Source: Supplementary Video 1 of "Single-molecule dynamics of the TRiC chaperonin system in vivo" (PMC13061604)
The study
The authors use single-particle tracking in living human U-2 OS cells to follow how the chaperonin TRiC and its co-chaperone prefoldin meet newly made proteins, during and after translation.

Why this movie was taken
It is an example of the basic two-colour recording of TRiC and ribosomes; no drug or knockdown is mentioned in its caption. TRiC carries a HaloTag on its CCT4 subunit, labelled with JF646 (magenta). Ribosomes carry SNAP-tagged large-subunit protein L10A, labelled with TF-TMR (green). Labelling is deliberately sparse (about 3% of TRiC, and a similar number of ribosomes), so that single particles can be detected. Single merged panel, TIRF microscopy (thin layer, less than 500 nm deep), both colours recorded at the same time on two cameras, 50 ms exposure per frame at 37 °C. The printed clock runs from 00:00 to 00:02 s. Scale bar 5 µm.

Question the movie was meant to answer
Do individual TRiC particles and ribosomes move together in living cells, and if so, for how long?

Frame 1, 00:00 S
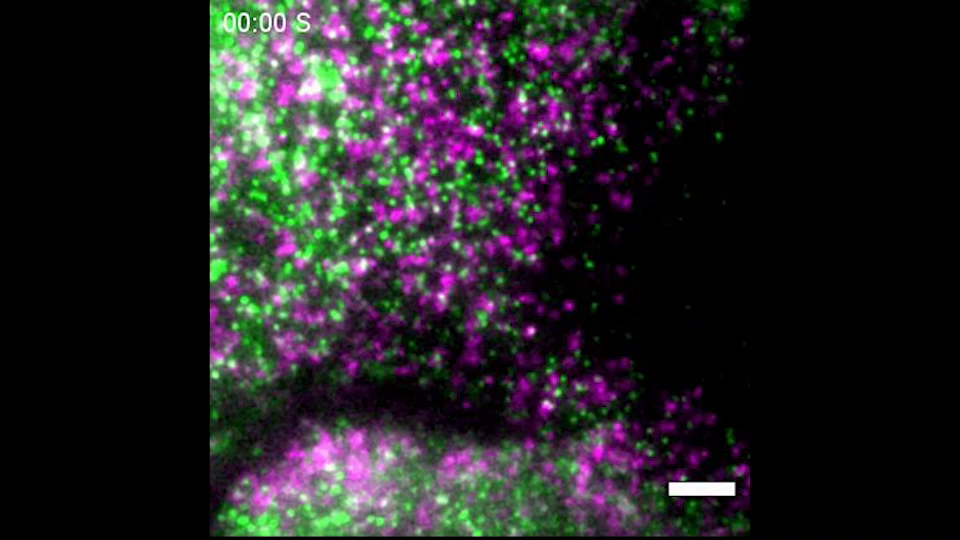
TRiC is a chaperonin of about 1 MDa, built from two stacked rings of eight different subunits. Known from other work, it binds unfolded proteins such as actin and tubulin, encloses them in its chamber using ATP, and releases them after folding attempts. It can engage some chains while the ribosome is still making them, with prefoldin helping to capture or deliver clients. A TRiC holding a nascent chain should therefore travel with its ribosome, whereas a chance encounter should separate within a frame or so. The recording tests this through CCT4 and L10A, tagged on only a small fraction of each machine, so many real partners will be unlabelled.

At the start, both machines are spread through the cytoplasm of what look like two neighbouring cells, or lobes, separated by a dark gap, and they thin out toward the cell margin. Ribosomes mostly form compact, round spots, while many TRiC spots are broader and smeared. This probably reflects faster TRiC diffusion during the 50 ms exposure, although its longer emission wavelength and defocus also broaden spots. Most particles are separate. Some TRiC and ribosome signals coincide, but in the crowded, thicker cytoplasm chance overlap is likely, so only shared movement across frames can support binding.

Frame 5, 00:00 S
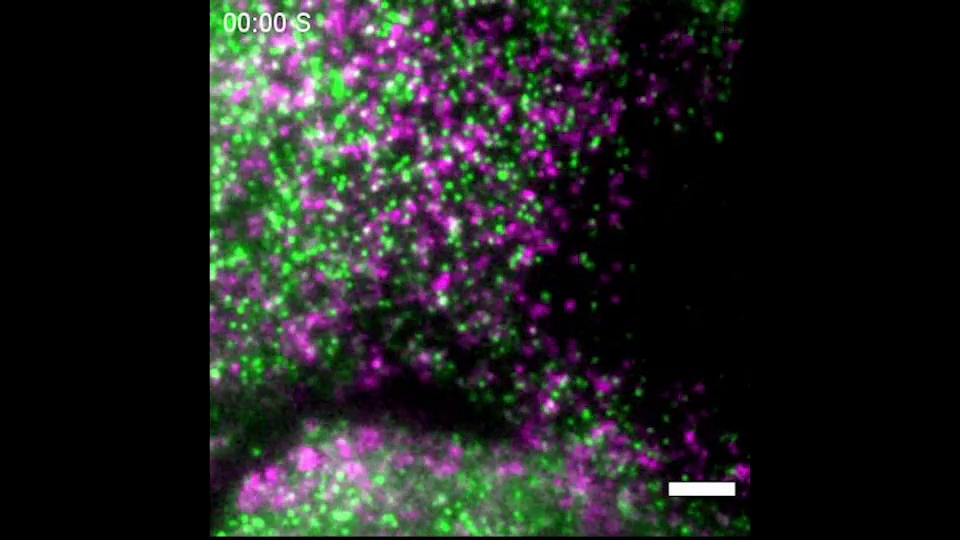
Over about 150 ms, most labelled TRiC explores the cytoplasm quickly while many ribosomes barely move. The TRiC pattern reshuffles between exposures so much that most particles cannot be matched by eye, supporting the earlier reading that fast diffusion smears them. Several ribosomes instead stay almost in place, including one at the thin cell margin. They are probably on polysomes or attached to the ER or cytoskeleton, although L10A alone cannot show that they are translating.

Against this turnover, a few coincident TRiC and ribosome signals persist. One compact pair in the middle of the upper cell's cytoplasm stays overlapped in every exposure, with almost no displacement. This is longer than a free TRiC would usually linger, so it could be TRiC held on a nascent chain. It remains a candidate: an autofluorescent granule or two independently trapped particles would look similar. Immobility alone does not imply ribosome binding, because one TRiC spot in the sparse periphery also stays put without a visible labelled ribosome, whose partner may be unlabelled.

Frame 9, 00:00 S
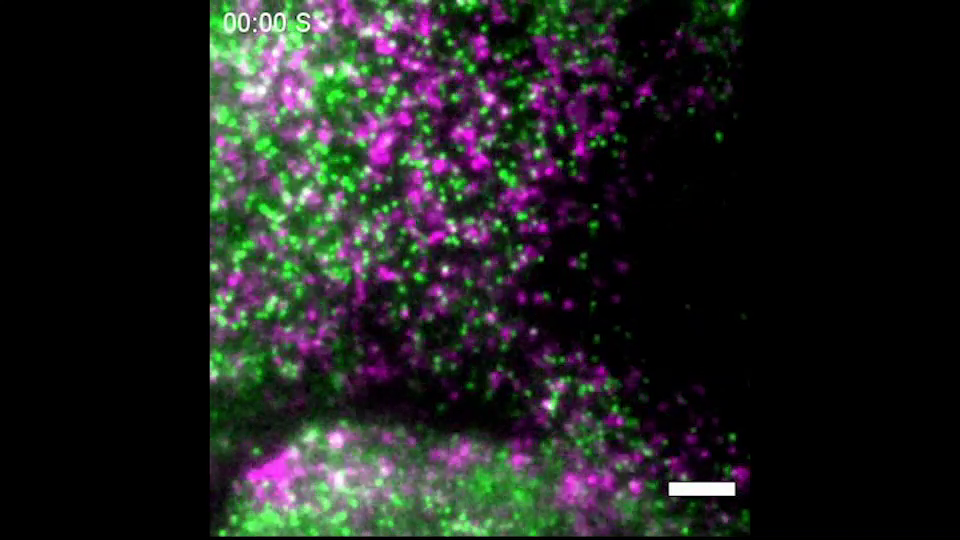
TRiC keeps sampling the cytoplasm by fast diffusion, and only a small subset is held in place. Most TRiC signals still rearrange from exposure to exposure, while the ribosome at the thin cell margin has not moved. The unpaired TRiC in the sparse periphery also stays within about a spot width, so its restraint is not a momentary pause.

The earlier candidate pair in the upper cell stays near its position for most of the interval, but by the end it no longer stands out. TRiC may have released, but bleaching, blinking or movement out of the thin illuminated layer would look the same. Stronger support for lasting association comes from two other overlaps, in the sparser cytoplasm near the end of the gap, which keep their positions throughout. Chance replacement is less likely there, although both are nearly immobile, so shared motion remains untested.

The broad TRiC patches at the lower cell's margin change shape too quickly to suggest assembly; they are probably blurred, overlapping mobile particles in thicker cytoplasm.

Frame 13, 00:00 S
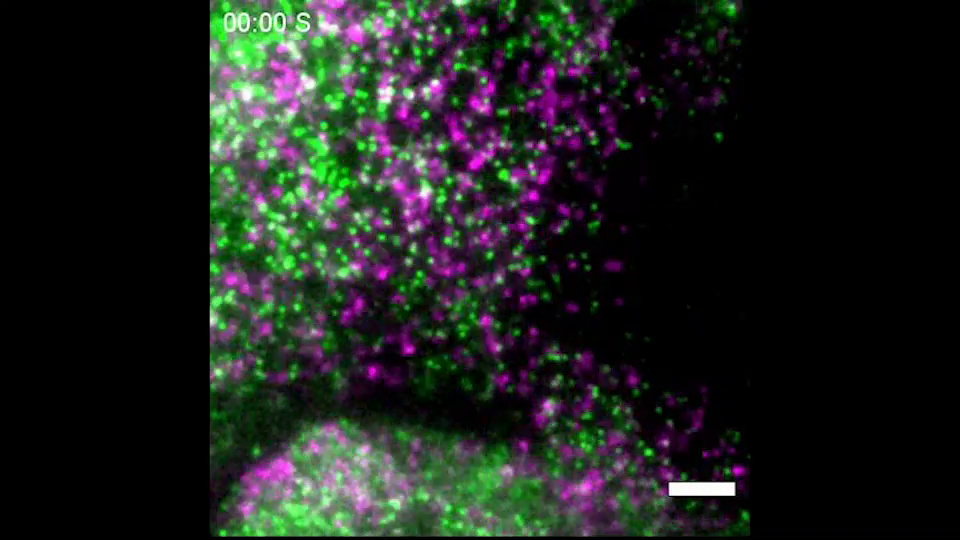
Fast exchange of TRiC continues to dominate over a more stable ribosome population. A broad TRiC patch deep in the upper cell stretches and disperses within about two exposures, while another appears nearby and then breaks up. That is too fast for building and dismantling an assembly and fits transient crowding of mobile complexes. Ribosomes in the same region form a tight group that keeps its place and brightens, possibly polysomes or ER-bound ribosomes, with others entering the illuminated layer.

TRiC and ribosome signals newly coincide in a short row in this crowded cytoplasm, and some overlap remains at the end. Two consecutive exposures here look identical, so this persistence rests on fewer independent observations than it seems, and chance overlap remains plausible.

Near the end of the gap, the bright overlap stays within roughly a spot width, although its shape changes, so TRiC may be retained there on a ribosome. The second overlap ends one-sidedly: its ribosome signal, present in eight exposures since the start (about 400 ms), vanishes within one exposure while TRiC stays where it was. A one-step loss fits bleaching of a single dye, or the ribosome leaving. Joint movement is still not demonstrated.

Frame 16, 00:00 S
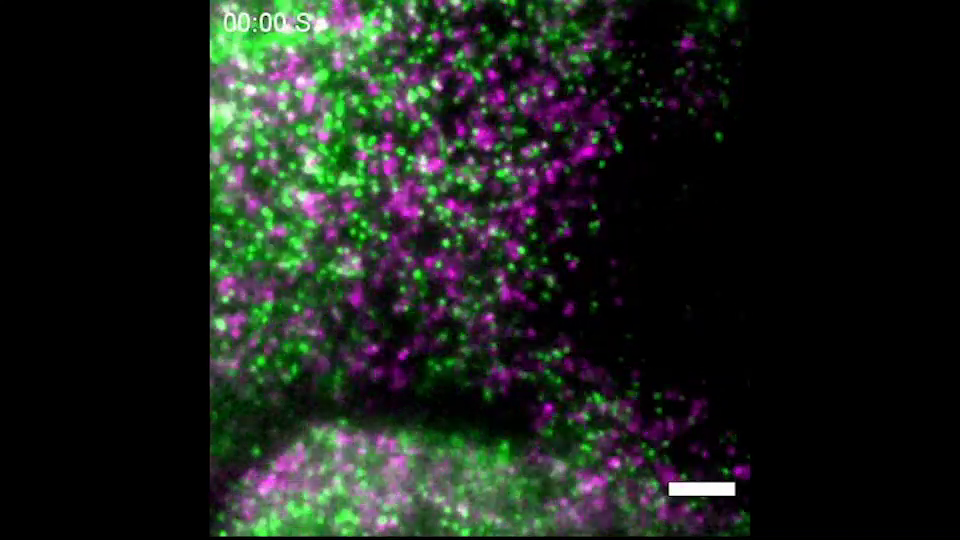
TRiC outlasts the ribosome signal at the best overlap, so the visible end of a contact here need not mean that TRiC let go. Near the end of the gap, TRiC and ribosome signals had shared a site since the start, through ten exposures (about 0.5 s), much longer than the crossings seen in crowded cytoplasm. The ribosome signal now fades over two exposures, while TRiC signal remains within about half a micrometre. The ribosome may have left, bleached or moved out of the thin illuminated layer, and the remaining TRiC may be held by something else or replaced by another molecule. At the neighbouring site, the TRiC whose ribosome signal vanished earlier also keeps its place.

In the upper cell's crowded cytoplasm, the short row of overlaps breaks up over about 150 ms: compact ribosome signals remain near part of the row, while most of the TRiC signal there has gone. That is what chance crossings by fast TRiC would produce, though short binding events that ended would look the same.

The ribosome at the cell margin stays put, but the tight ribosome group in the upper cell loosens and partly dims, so it was not as stable an ensemble as I suggested.

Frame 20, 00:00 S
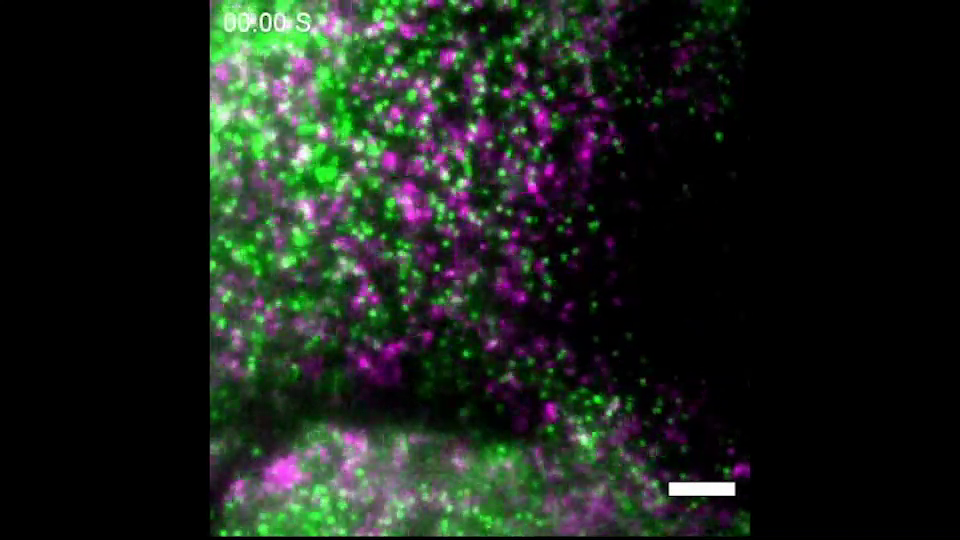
Ribosomes and TRiC are mostly being held in separate places in the upper cell, so local retention need not mean they are bound to each other. A compact ribosome group about 1.5 µm across appears within one exposure and stays for the next two, with little TRiC signal over it. That is too fast for newly made ribosomes; probably a polysome cluster or ER-bound ribosomes entered the illuminated layer. With about 3% of TRiC labelled, unlabelled TRiC could still be there.

Nearby, a broad TRiC patch keeps its place for about 150 ms while its outline reshapes, and at the lower cell's margin scattered TRiC gathers into a compact patch that lasts two exposures. In other human cells, closed TRiC forms small linear or circular clusters that are unrelated to polysomes (PMC11754096), but micrometre-wide patches in sparsely labelled cells are more probably several mobile particles blurring together.

Some retention is shared: toward the upper cell's margin, two TRiC spots each keep a ribosome within about 0.3 µm in all four exposures. Near the end of the gap, the TRiC left alone by its ribosome vanishes within one exposure, as a single bleaching or departing particle would. The ribosome at the cell margin still has not moved, and new overlaps near the end of the gap are too recent to show binding.

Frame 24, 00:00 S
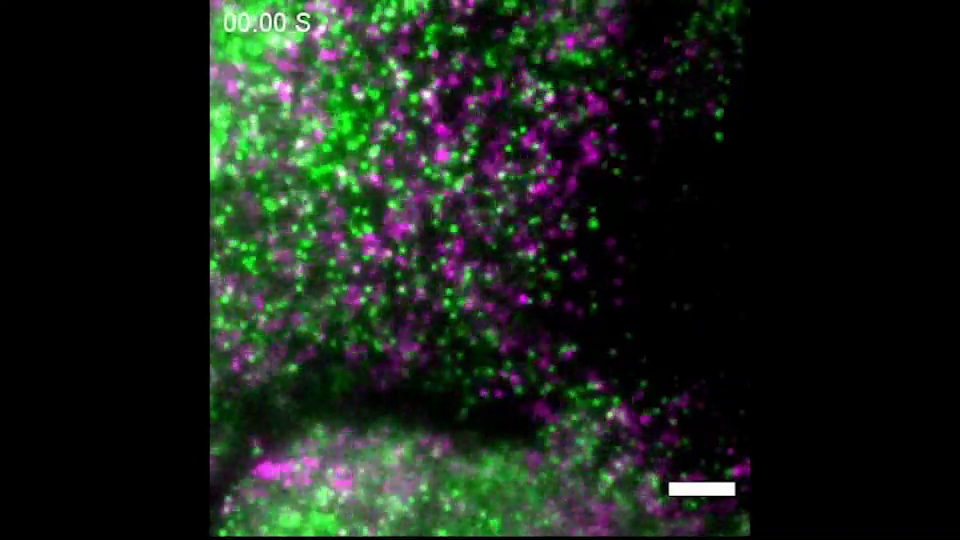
TRiC confinement is loosening, which suggests that the broad patches are changing groups of mobile particles rather than solid assemblies. In the upper cell, the patch that had kept its place splits into two, then gives way to a dimmer, more diffuse signal. At the lower cell's margin, TRiC stays concentrated for most of the interval, then becomes a streak a few micrometres long within one exposure. Probably other TRiC arrived or entered the illuminated layer along the margin, since diffusion of the original particles alone would hardly spread that far.

The compact ribosome group also shrinks and loosens into a band, while ribosomes beside it remain clustered. A polysome or ER-bound cluster shifting within the thin layer could explain this, but bleaching would also dim it.

Against this turnover, two overlaps in the upper cell, one in its crowded lower part and one toward its sparser margin, keep TRiC and ribosome within about 0.3 µm through all four distinct exposures (two others are identical). They are better binding candidates than the overlaps near the end of the gap, which have rearranged again. Both barely move, so shared travel remains untested. The margin ribosome remains fixed.

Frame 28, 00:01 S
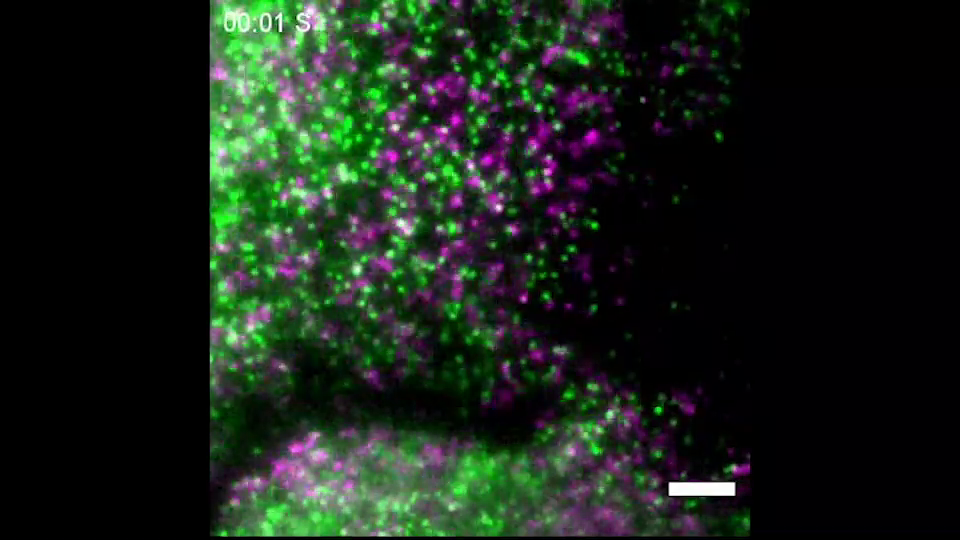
TRiC continues to exchange quickly, but the two overlaps in the upper cell that formed in the last interval persist, which makes them the better binding candidates. In both, TRiC and ribosome signals stay within about 0.3 µm in all four exposures, so each has now lasted about 350 ms. They could be TRiC held on a nascent chain of an anchored ribosome, although a granule or repeated crossings over a stationary ribosome remain possible, and such immobile pairs do not demonstrate joint movement.

An overlap beside the loosening ribosome band is weaker evidence: TRiC is compact there for only two exposures, then spreads along the band as the band breaks up. Even isolated ribosomes carry an apparent TRiC signal about a quarter as bright, probably bleed-through or compression, so faint TRiC over bright ribosomes cannot count as contact. A brighter overlap farther into the same cell stands out only at the end, within a changing TRiC patch, so it is too recent to count.

At the lower cell's margin, the TRiC streak breaks into separate patches along the edge, supporting mobile particles rather than a fixed assembly. TRiC signal in the upper cell has fallen by more than a third since the start, probably through bleaching. The margin ribosome still holds its place and brightness.

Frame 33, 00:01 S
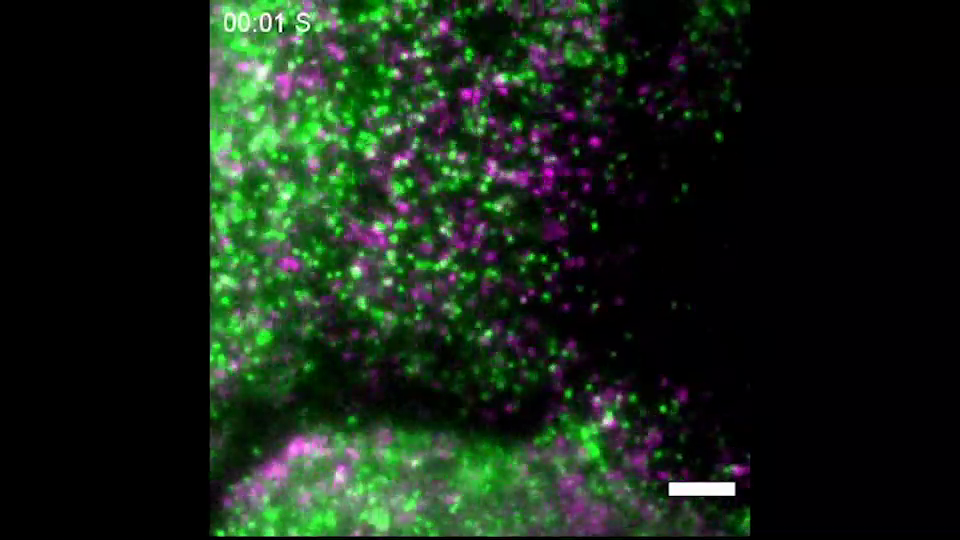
TRiC that is already held gains a ribosome, the clearest encounter so far. In sparse cytoplasm toward the upper cell's margin, TRiC signal has kept one site since the start; ribosome signal now appears directly on it and stays within about 0.1 µm through all five distinct exposures, about 250 ms. TRiC does not move, so a ribosome may have docked at an anchored TRiC, perhaps through a nascent chain, but a ribosome dye switching on or a ribosome entering the thin layer would look the same.

The two earlier candidates also persist in all five exposures, bringing each to about 0.55 s. Their TRiC signal is about as strong as the ribosome signal in this display, well above the faint bleed-through, though a granule or repeated TRiC visits remain possible. The brighter overlap in the changing TRiC patch ends differently: TRiC fades over a few exposures while the ribosomes remain.

TRiC elsewhere condenses from a broad patch into a compact spot that then holds its place without an obvious labelled ribosome, so its restraint could come from an unlabelled partner or something else.

At the lower cell's margin, TRiC dims and then concentrates again along the same edge. The site persists while its occupants probably exchange. The margin ribosome remains fixed.

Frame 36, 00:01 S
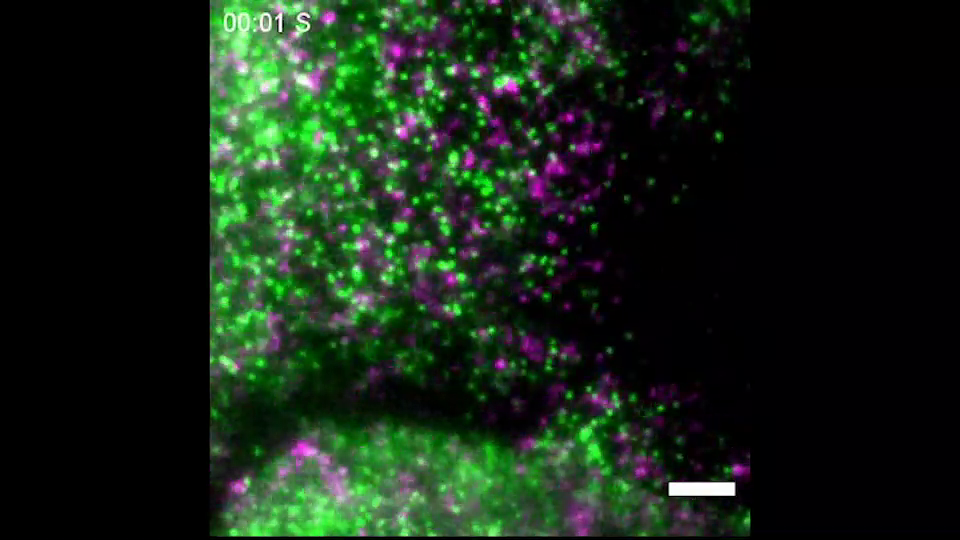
TRiC retention appears as holding of a few particles within a largely mobile pool, and TRiC can again outlast its ribosome signal. Toward the upper cell's sparser margin, the ribosome that appeared on a held TRiC vanishes within one exposure after six exposures (about 300 ms), while TRiC stays in place. The ribosome could have left or its dye bleached. Of the two longer-lived candidates, one still overlaps in every exposure; in the other, the TRiC and ribosome centres separate by about 0.4 µm.

Two further compact overlaps with ribosomes each keep their place within about a spot width through all four exposures, each standing out most in a middle exposure. One sits beside a ribosome cluster that disperses around it. Both could be TRiC held on a nascent chain, with focus or successive TRiC visits altering the overlap, but chance overlap is likely in such dense cytoplasm.

Some TRiC is held without an obvious labelled ribosome: one spot in the upper cell stays put for about three exposures before fading. TRiC at the lower cell's sparse edge remains throughout, with ribosome signal beside it rather than clearly on it.

At the lower cell's margin, the TRiC band contracts to a patch, then an arm extends inward within one exposure, again favouring regrouping of mobile particles. The margin ribosome remains fixed.

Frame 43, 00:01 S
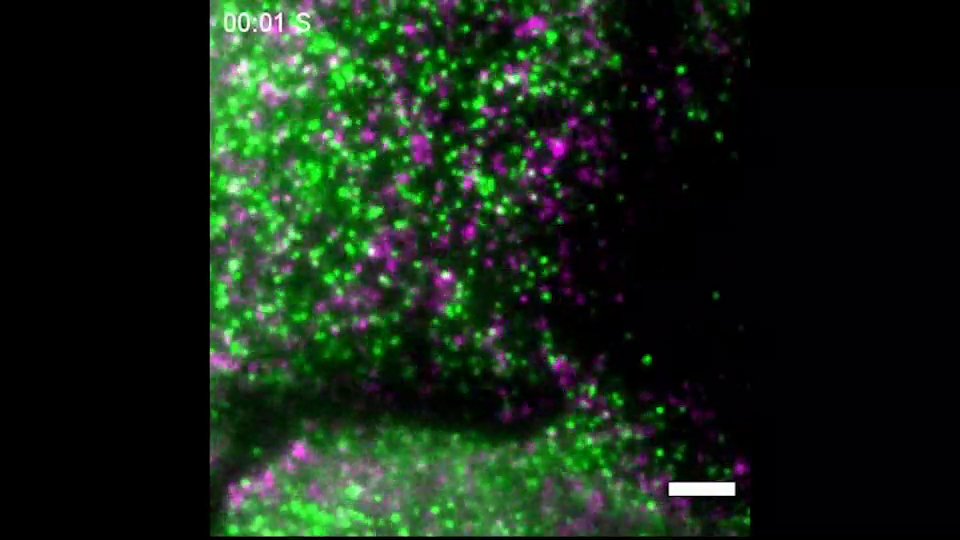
TRiC is still mostly mobile, and the sparse periphery now shows that some ribosomes are mobile too, so my contrast between fast TRiC and a stable ribosome population was too simple. Several peripheral ribosomes disappear from their earlier positions, and bright ones stand out by the end where none were obvious before. These may be free subunits or unanchored ribosomes moving through the thin illuminated layer, although bleaching could explain some losses. The margin ribosome remains fixed.

In the upper cell, one TRiC spot beside a ribosome cluster overlaps ribosome signal strongly for one exposure. TRiC stays near that site afterward while the overlap weakens, which would fit a brief contact or successive visits better than a stable pair. Nearby, TRiC forms an elongated streak that shortens into a patch without leaving its place, probably several locally confined particles.

At the lower cell's margin, the inward arm vanishes within one exposure, and TRiC later separates into spots along the edge. TRiC at the sparse edge persists, but the unpaired TRiC that had kept its place in the sparse periphery since the start vanishes within one exposure, about 1.5 s in, as a single bleaching or departing particle would. These changes span six distinct exposures, about 250 ms.

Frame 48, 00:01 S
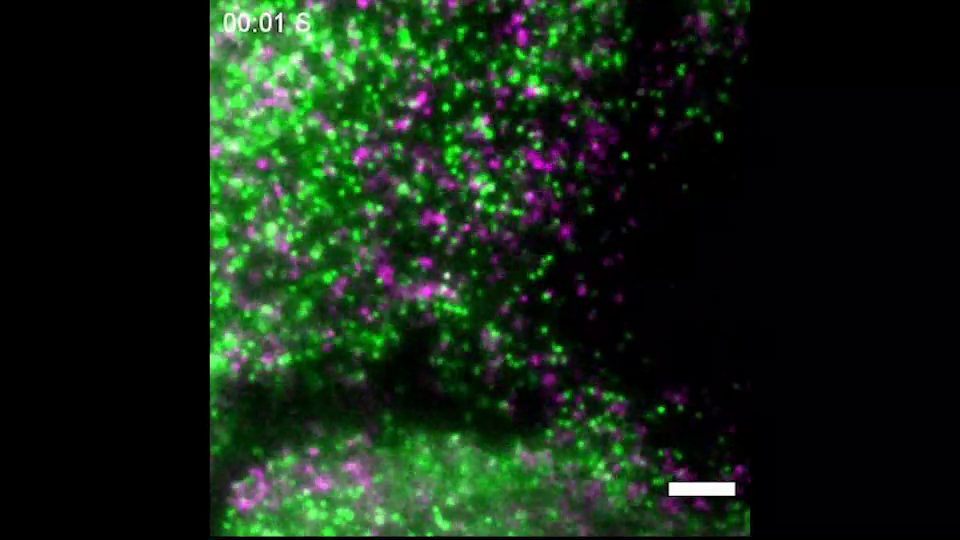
A TRiC and a ribosome meet and settle together in the lower part of the upper cell, although most TRiC stays mobile. A bright ribosome appears within one exposure about 0.4 µm from a TRiC spot already there; over about 150 ms the two draw together, and their centres lie within 0.1 µm in the last two distinct exposures. This fits TRiC catching a nascent chain, but it could be a close pass, and the pair moves too little afterward to show joint travel. The five distinct exposures span about 200 ms.

Higher in the same cell, TRiC and ribosome signals meet and overlap strongly for about two exposures, then separate: TRiC shifts away while the ribosome dims where it was. Brief binding or a passing contact could each explain that. Nearby, a TRiC patch compacts, holds its place, then fades, probably as confined particles disperse.

Two bright peripheral ribosomes vanish within one exposure, favouring passage through the illuminated layer, while the margin ribosome stays fixed. At the lower cell's margin, TRiC spots regroup into a ring about 2.5 µm wide, but only in the last exposure, so chance arrangement is likely.

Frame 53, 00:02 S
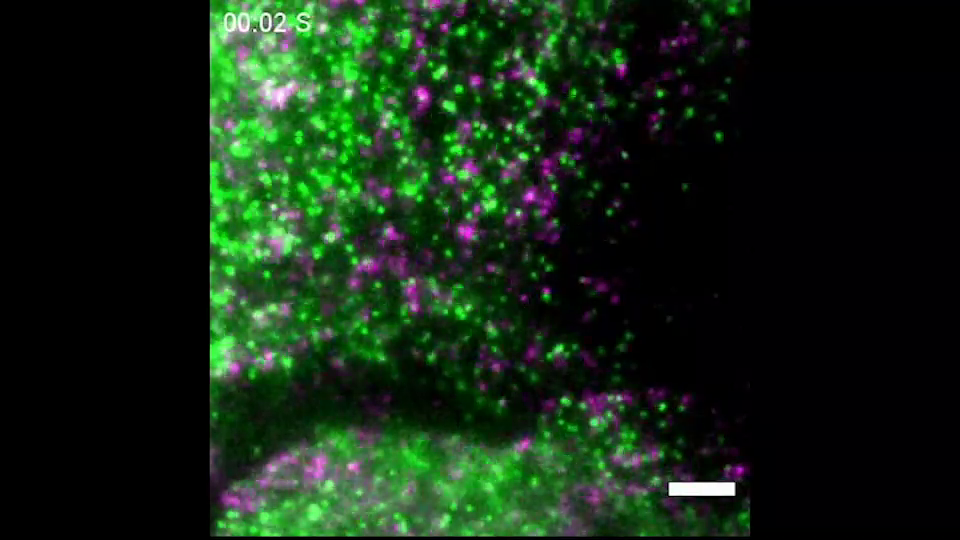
TRiC can be locally retained in ribosome-rich cytoplasm, although this does not yet show pairwise binding. Deep in the upper cell, a weak TRiC patch over dense ribosomes strengthens within one exposure, then keeps its place for about 150 ms while its outline reshapes. At nearly 3 µm wide it must contain several particles, perhaps confined among polysomes or ER, and chance overlap with so many ribosomes is likely.

The TRiC and ribosome that had drawn together in the same cell stay within 0.1 µm for one more exposure; the ribosome signal then vanishes within one exposure, leaving a dimmer TRiC close by. Their tight contact therefore lasts at least three exposures, about 150 ms, and ends by departure, bleaching or defocus. Another TRiC spot stays near its site for about 200 ms, spreading and recompacting, without an obvious labelled ribosome.

At the lower cell's margin, the TRiC ring breaks up into patches along the edge, supporting a chance arrangement. The margin ribosome and the TRiC held at the sparse edge remain fixed; no pair visibly travels together.

